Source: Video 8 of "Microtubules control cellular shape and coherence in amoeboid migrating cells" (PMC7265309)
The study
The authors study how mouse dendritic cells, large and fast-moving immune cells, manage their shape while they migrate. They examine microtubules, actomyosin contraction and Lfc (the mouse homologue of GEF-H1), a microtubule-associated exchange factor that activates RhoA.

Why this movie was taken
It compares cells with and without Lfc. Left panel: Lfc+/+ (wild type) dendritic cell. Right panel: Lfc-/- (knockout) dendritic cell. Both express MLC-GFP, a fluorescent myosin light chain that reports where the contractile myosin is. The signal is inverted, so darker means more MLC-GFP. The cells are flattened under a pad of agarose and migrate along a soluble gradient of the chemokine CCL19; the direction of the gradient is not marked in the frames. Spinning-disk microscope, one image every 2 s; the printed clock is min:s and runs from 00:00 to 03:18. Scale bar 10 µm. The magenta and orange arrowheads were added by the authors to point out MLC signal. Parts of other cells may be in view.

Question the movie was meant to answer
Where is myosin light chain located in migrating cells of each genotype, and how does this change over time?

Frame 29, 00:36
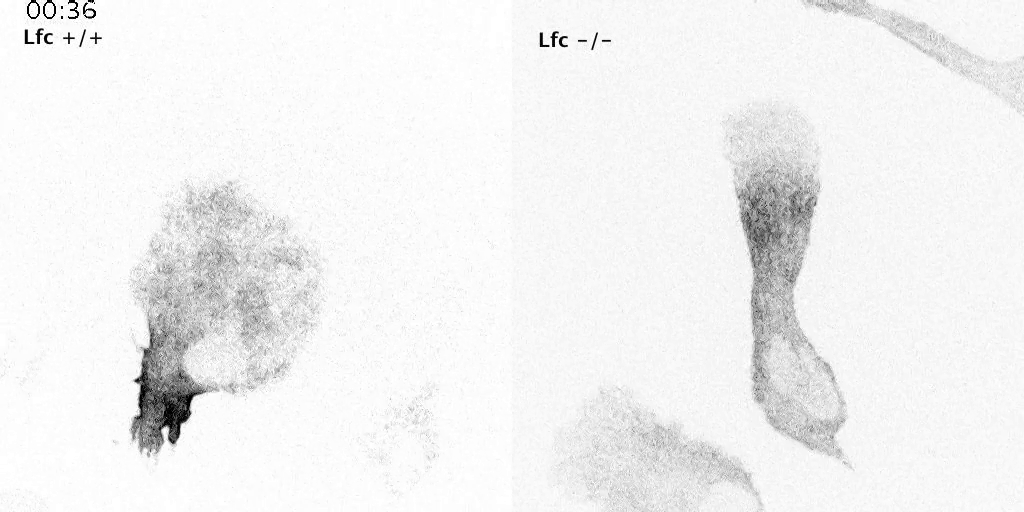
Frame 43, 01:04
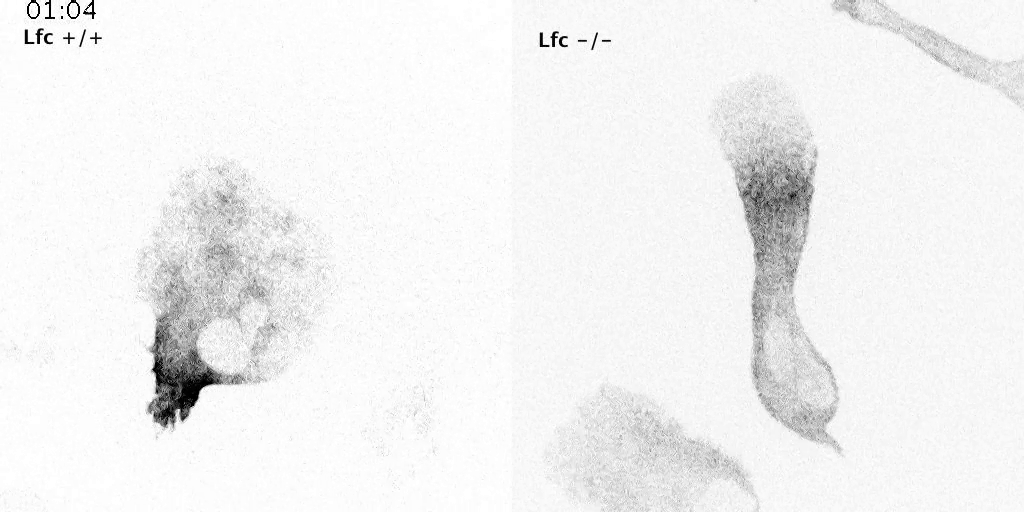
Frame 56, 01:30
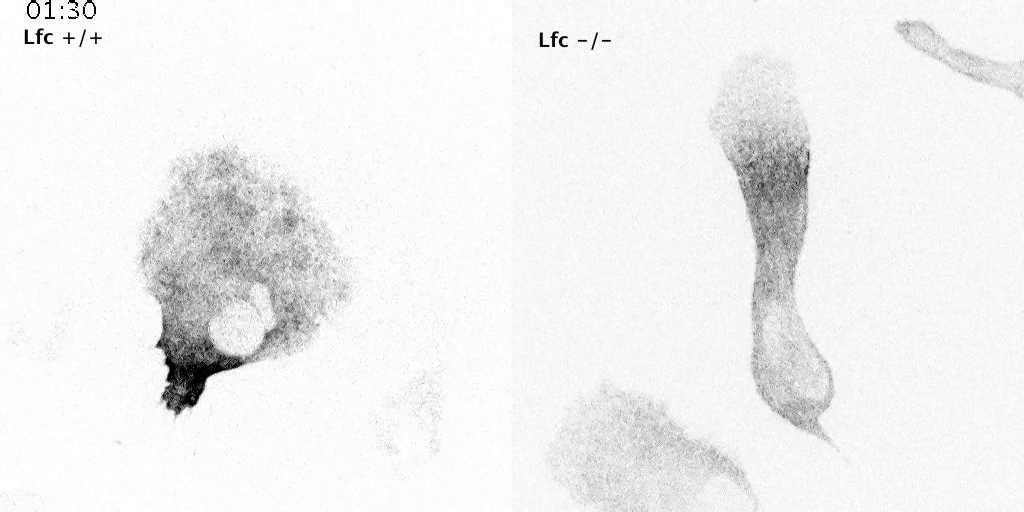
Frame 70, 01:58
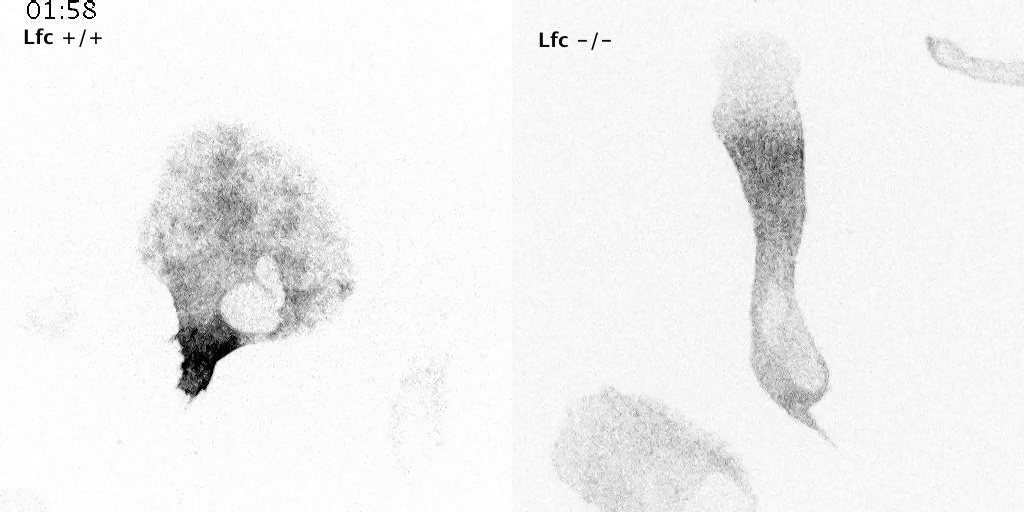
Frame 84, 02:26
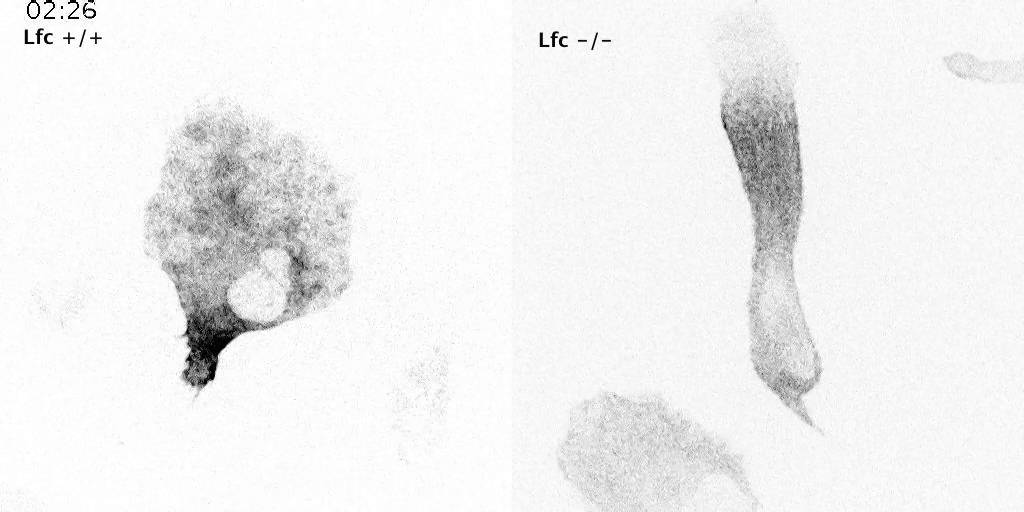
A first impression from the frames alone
Myosin condenses into a self-sustaining transverse band ahead of the nucleus and travels with the front. In the frames, diffuse neck MLC sharpens into a band within about 20-30 s. The band keeps a speckled front border about 20 µm behind the tip, fine lengthwise streaks inside, and travels forward for the rest of the movie. Loss of a rear-acting RhoA activator would predict weak or scattered myosin, so a stable, ordered forward compartment is unexpected. The near-constant lag behind the tip suggests (inference) that a process spaced from the leading edge sets its position: retrograde actin flow converging where it slows, a second RhoA activator there, or microtubule-free cortex. Thicker cytoplasm in the neck is a simpler alternative.

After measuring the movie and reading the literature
Forward myosin band rebuilds itself without Lfc
In one crawling dendritic cell lacking the RhoA activator Lfc, myosin gathers about 20 µm behind the front edge, and the band seems to advance by adding myosin at its front border while the myosin spots there stay almost still on the surface.

A migrating dendritic cell must pull its body after its front. This Lfc-/- cell lacks a microtubule-linked RhoA activator; its rear is myosin-poor and myosin lies between the front sheet and the nucleus. Everything live below is 1 of 1 knockout cell. No thickness, actin or RhoA channel exists for it, and no other movie carries myosin.

The observation holds. From frame 11 to 43 (64 s) the forward signal rises from 66 to 103 grey levels and its length at 75% of peak shrinks from 34 to 10.7 µm, at almost unchanged width. Total signal is nearly flat, so myosin is redistributed. The border stays 19.5 ± 1.3 µm behind the tip until the tip leaves view. Against the first reading, forward myosin was already there at the start, and the tight band lengthens again to 24 µm.

"Travels with the front" is true of the pattern and not of its material. Speckles at the border are almost still, while the border passes over them at about 9.5 µm/min. At fixed positions myosin rises 3.4-4.3-fold as it passes, in 18 of 18 rows. Further back, speckles move forward at 3 to 8.5 µm/min, so the zone shortens.

This lets flow convergence be tested. Slowing flow predicts a density gain of 1.3-1.7-fold; the measured gain is 4.6-9.9-fold. Front gain and rear loss balance cleanly in 2 of 3 epochs; in the first, flux rises again near the nucleus. As a thickness proxy, dye in one control cell of another movie rises only 1.2-1.4-fold where MLC rises 4.7-5.7-fold, and peaks in the cell body. That cell is not described as a knockout, so thickness is made less likely and not excluded. Recruitment at the front is therefore an inference; its signal is untested.

The surprise is smaller than claimed. The paper states that wild-type cells have a central pool at the base of the lamellipodium and that knockouts keep it. It plots this cell's forward-moving peak, and a stable central position in seven cells. Baseline phospho-MLC is not different in knockouts, and the wild-type cell shows a late forward pool.

The nearest opened paper describes myosin spots renewed behind adhesions at an advancing lamellipodium-lamellum boundary. What is left as new is that behaviour in one fast dendritic cell without Lfc, and the estimate that convergence is too weak. Verdict: real, mostly reported, a modest new reading. LifeAct/MLC with a volume dye in several cells of both genotypes would decide it.

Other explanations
1. Thicker cytoplasm in the neck (10% as main cause; a minor contribution is likely). FOR: no volume marker in this cell; speckle contrast relative to mean is about the same inside and outside the band (0.10-0.21), so texture cannot exclude it; cell width narrows while fixed rows brighten. AGAINST: 3-fold shortening of the band in 64 s at almost unchanged peak width and nearly flat total; the dye profile in 1 control cell is far shallower and peaks further back, in the cell body; endogenous phospho-MLC is concentrated just ahead of the nucleus in the one fixed KO cell shown.
2. Converging flow without net assembly (7%). FOR: convergence is measured. AGAINST: predicts 1.3-1.7-fold against 4.6-9.9-fold measured.
3. A fixed myosin structure carried forward (under 3%). AGAINST: border speckles do not advance.
4. Gain, focus or compression artefact (under 3%). AGAINST: no lasting KO brightness step, uncorrelated background.
5. A second RhoA activator, adhesion or microtubule-free cortex placing the band: untested, may coexist with the best explanation. Active RhoA is reduced but not absent in KO cells and baseline pMLC is not different.

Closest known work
Nearest: PMC2535565 (opened): the lamellipodium-lamellum boundary in spreading and migrating cells; myosin II is a lamellum component; myosin spots flow away from focal adhesions while new ones keep appearing behind them, so density stays constant; the boundary advances. Same kind of turnover at an advancing boundary. Left as new: the same behaviour in 1 fast dendritic cell without Lfc, and an estimate that convergence is too weak to account for the enrichment.
PMC7265309 (source, opened): same cell, central MLC kept without Lfc; no speckle motion or turnover analysis found.
PMC4491822 (opened): transient myosin IIA enrichment at the front of immature dendritic cells in channels, linked to slow migration; here the zone sits behind a fast front.
PMC12307229 (opened): central F-actin pool between front and nucleus in confined dendritic cells, commoner under stiff agarose; similar place, but a pushing actin pool, and the passages read describe no myosin band there.
PMC12533555 (opened): kinesin-1 restrains GEF-H1/RhoA in dendritic cells; a pathway lead only.

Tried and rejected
Whole-cell brightening or gain change: rejected by the nearly flat KO total. Fixed-pattern noise faking stationary speckles: rejected, background correlation near zero. Speckle contrast as a thickness test: uninformative. Rear-edge speed for frames 11-40: discarded, the detector jumped from row 340 to 423. Wild-type cell: a similar speed pattern at frames 11-60 (0.0 in front, +2.6 to +3.4 µm/min further back), and at f86 and f106 its forward rows (about 200-220) are brighter than the rows just behind, so a forward pool is not unique to the KO; the panel's brightness jumps ruled out a flux budget. Neighbouring KO cell as a replicate: not used, only partly in view and unreadable at gain 2. Dye profile: only the control cell of Video 3 was used, not the PST-1 cell; it was illuminated locally during the movie. Video 7: Lfc-GFP/EB3 show filaments, so no thickness measurement was attempted.

